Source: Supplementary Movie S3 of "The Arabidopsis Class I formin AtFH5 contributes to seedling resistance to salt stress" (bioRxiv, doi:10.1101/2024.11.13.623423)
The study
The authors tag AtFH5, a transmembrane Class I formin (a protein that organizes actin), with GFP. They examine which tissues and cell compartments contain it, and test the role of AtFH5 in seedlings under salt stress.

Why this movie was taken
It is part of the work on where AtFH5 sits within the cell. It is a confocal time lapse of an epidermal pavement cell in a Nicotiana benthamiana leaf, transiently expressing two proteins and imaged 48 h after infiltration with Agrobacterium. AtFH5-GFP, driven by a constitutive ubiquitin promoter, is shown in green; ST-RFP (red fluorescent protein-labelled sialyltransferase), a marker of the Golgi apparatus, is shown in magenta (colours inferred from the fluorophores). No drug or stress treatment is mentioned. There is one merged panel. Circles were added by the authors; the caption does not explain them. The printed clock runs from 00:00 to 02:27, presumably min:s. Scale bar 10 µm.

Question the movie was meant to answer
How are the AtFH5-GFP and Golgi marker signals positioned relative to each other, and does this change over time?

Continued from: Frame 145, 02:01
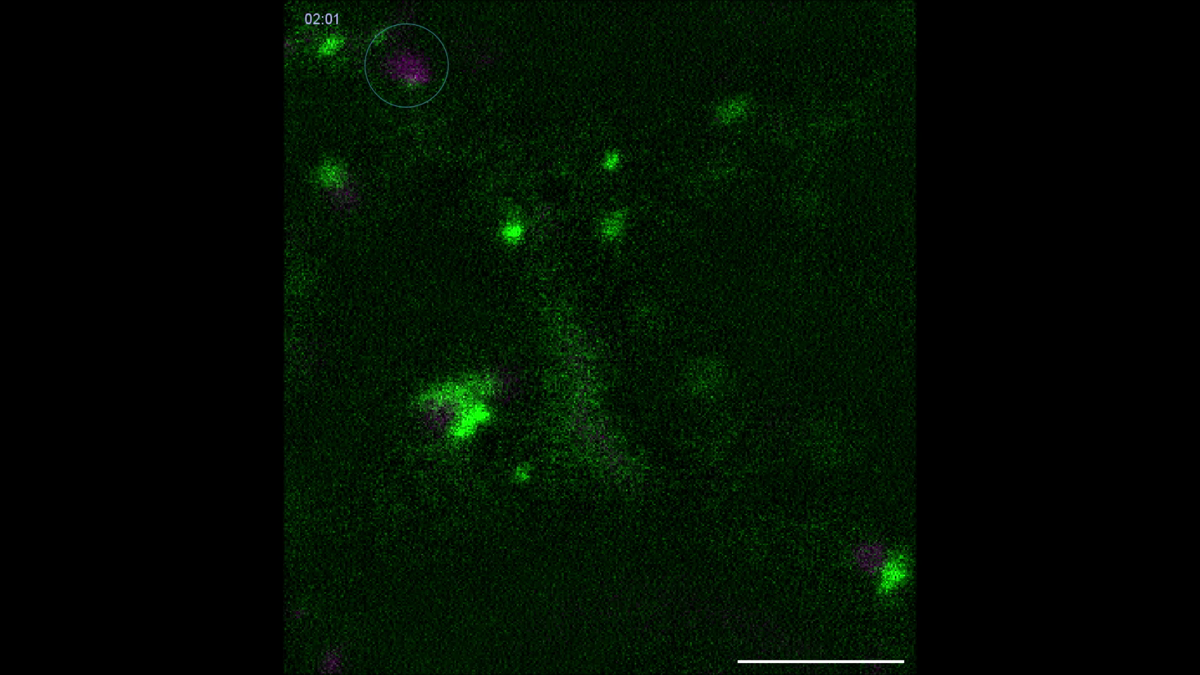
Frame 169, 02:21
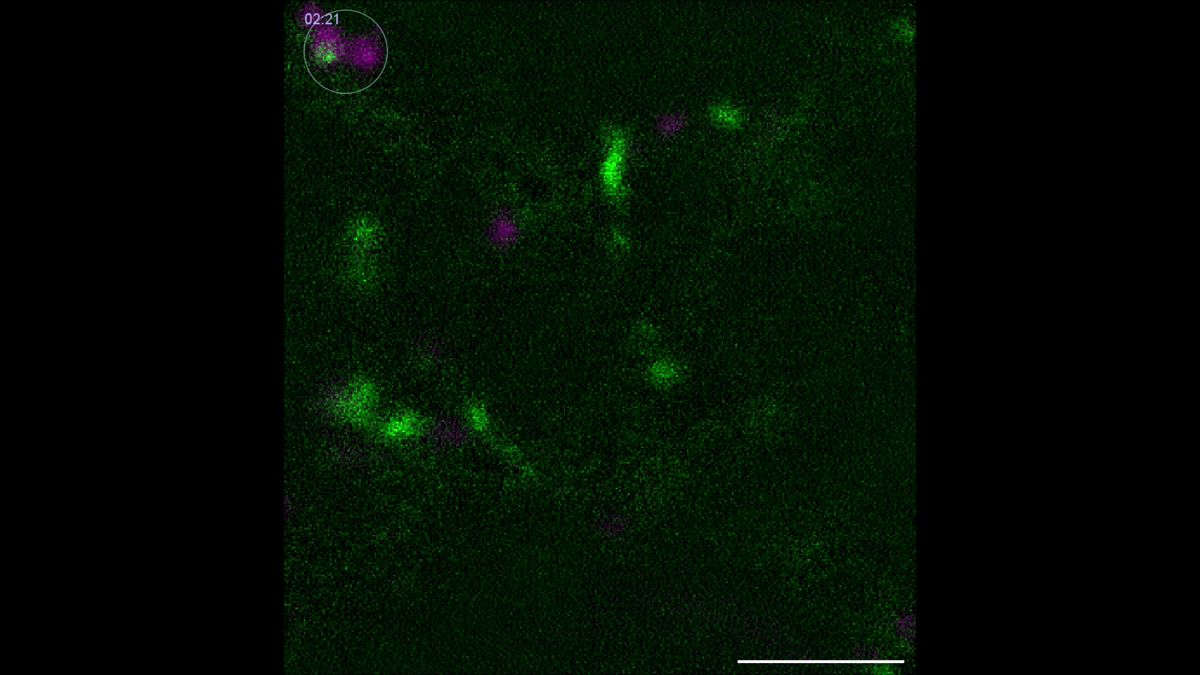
The dense AtFH5 cluster came apart within 5-10 s, which supports docking of separate compartments rather than fusion. By 02:06 a bright AtFH5 punctum lay clear of it and a patch sat between two dim Golgi bodies. From 02:11 to 02:16 one AtFH5-Golgi pair there moved only about 1 µm or less. By 02:21 AtFH5 flanks probably that same Golgi on both sides, one punctum trailing a thin tail that may be a tubule or motion smear.

Bright Golgi bodies entered at the upper left by 02:06 and at the centre and lower left by 02:11, standing out from bleached residents as if newly arrived from outside the imaged plane. The three the authors circled at 02:11 have no AtFH5. The central one stayed unpartnered to 02:21 while drifting about 2 µm, so poor focus is unlikely to explain it. At the lower right, AtFH5 left its Golgi by 02:06 while the Golgi moved some 3 µm, so that contact was breakable. The upper-left pair moved about 2 µm together as the contact rotated, before its ST-RFP faded.

Golgi bodies have gathered in the upper-left corner, one overlapping AtFH5. The upper-right free punctum still barely moves, although a Golgi sits about 3.5 µm away.

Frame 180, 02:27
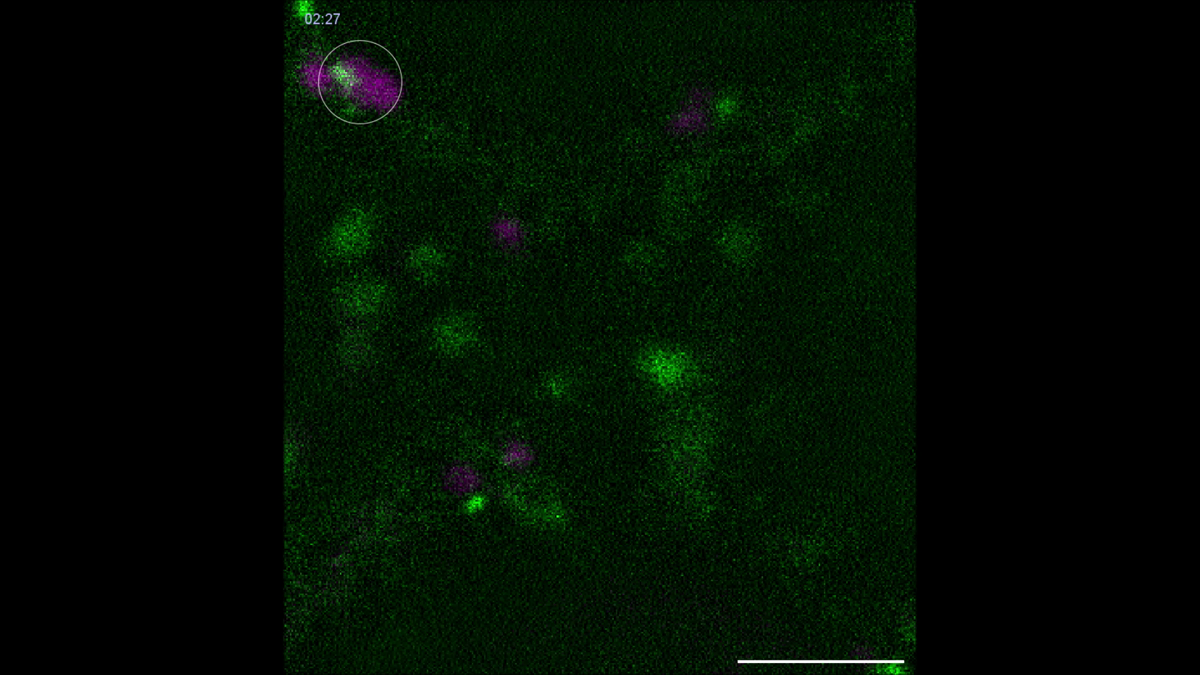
The circled Golgi group moves together and keeps its AtFH5 compartment, so the movie ends with association surviving a short shared run. The two circled Golgi bodies probably moved 2-2.5 µm away from the corner where they had gathered and AtFH5 about 1.7 µm the same way, still overlapping ST-RFP. A shared strand, or stacking in depth, could give the same picture.

Elsewhere the AtFH5 pool has redistributed. The bright elongated compartment and the lower-left chain are gone, and several dim, soft AtFH5 puncta lie without ST-RFP, probably free compartments partly out of focus. Most ST-RFP has bleached by now, so a dim Golgi partner could go unseen. The central Golgi stayed still and unpartnered. Below it, a compact AtFH5 punctum touches one of two Golgi bodies, but whether this pair came from the chain is unclear. At the upper right, a Golgi closed from about 3.5 to 2.3 µm on the nearly still free punctum, without clear contact.

Overall, AtFH5 occupies mobile, largely non-Golgi compartments that often adjoin Golgi, some contacts lasting and others brief. A TGN or endosomal identity fits, but needs its own marker.

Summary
Plant Golgi stacks are scattered and, in other studies, carried along actin by myosin. In this leaf cell, AtFH5-GFP sits on small mobile compartments that mostly lie outside the ST-RFP-marked Golgi, though many touch it. At 00:00 several puncta abut Golgi bodies while others stand alone. The surest lasting contacts are on slow Golgi: the upper-right pair kept its centres 1.2-1.8 µm apart from 00:20 to 01:10, and a lower-left pair stayed joined from 00:35 to 01:31. Others seem to travel: one Golgi body probably ran about 8 µm between 00:45 and 01:05 with AtFH5 at its rim. Some contacts are brief, as when a pair circled at 00:35 was about 5 µm apart by 00:45. AtFH5 can change sides on a Golgi body, as around 01:36, through movement, stack rotation or partner exchange. Golgi bodies and AtFH5 compartments gathered into files, probably along cytoplasmic strands, at 01:16 and 01:46, then dispersed. A dense cluster around Golgi formed by 02:01 and came apart soon after. At 02:27 a circled group retained overlapping AtFH5, while other compartments of both kinds were alone. Fast runs across 5 s are inferred matches.

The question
The movie answers this well for position and partly for attachment. AtFH5 and the Golgi marker are mainly distinct but often adjacent: about 18% of the AtFH5 area overlaps ST-RFP. About 41% of AtFH5 puncta lie within 2.2 µm of a Golgi centre, against 7% after random displacement and 17% when matched to Golgi from other times, so crowding alone does not explain the proximity. Their relative positions clearly change: pairs persist, rearrange or separate (00:35-00:45, 01:16-01:21, 02:01-02:27), and the authors circle unpartnered as well as partnered Golgi. There is no steady trend (42, 42 and 37% near Golgi in successive thirds). ST-RFP bleaches several-fold while AtFH5 stays bright, so dim late Golgi can be missed, and bright late Golgi probably arrived from outside the imaged plane. The movie does not establish a physical tether. In other work, plant TGN detaches from and reattaches to Golgi repeatedly (PMC9096111), which this resembles. The companion movie with the endosomal marker ARA6-RFP shows much greater overlap with AtFH5, about 69% by the same kind of measure, so later endosomes may contribute too; no TGN marker is present here.

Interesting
1. AtFH5 changes sides on some Golgi bodies (00:45, 01:36), yet stays on the same side of others for the better part of a minute. This could mean a mobile TGN-like partner, stack rotation or exchange. I am confident that positions change, but not why. Faster three-dimensional imaging with cis-Golgi and TGN markers would distinguish them.

2. The upper-right AtFH5 punctum stays nearly still while nearby bodies run about 1 µm/s (01:31-01:56). It was paired with a Golgi body until about 01:10; that body's ST-RFP then faded and probably moved off, so whether the punctum is truly free is uncertain. It may be anchored to the cortex, plasma membrane or ER, or merely lack motors. The stillness is secure and the cause unknown. Co-imaging those membranes with a more photostable Golgi marker, and comparing movement after actin depolymerization or myosin inhibition, would test this.

3. AtFH5 compartments form brief files (01:16, 01:46). They may follow an actin bundle, or AtFH5 may help organize one. A shared path is likely; an AtFH5 role is speculative. Live actin labelling, with AtFH5 lacking its actin-nucleating FH2 domain and native-promoter expression, would help separate these and check for overexpression effects.

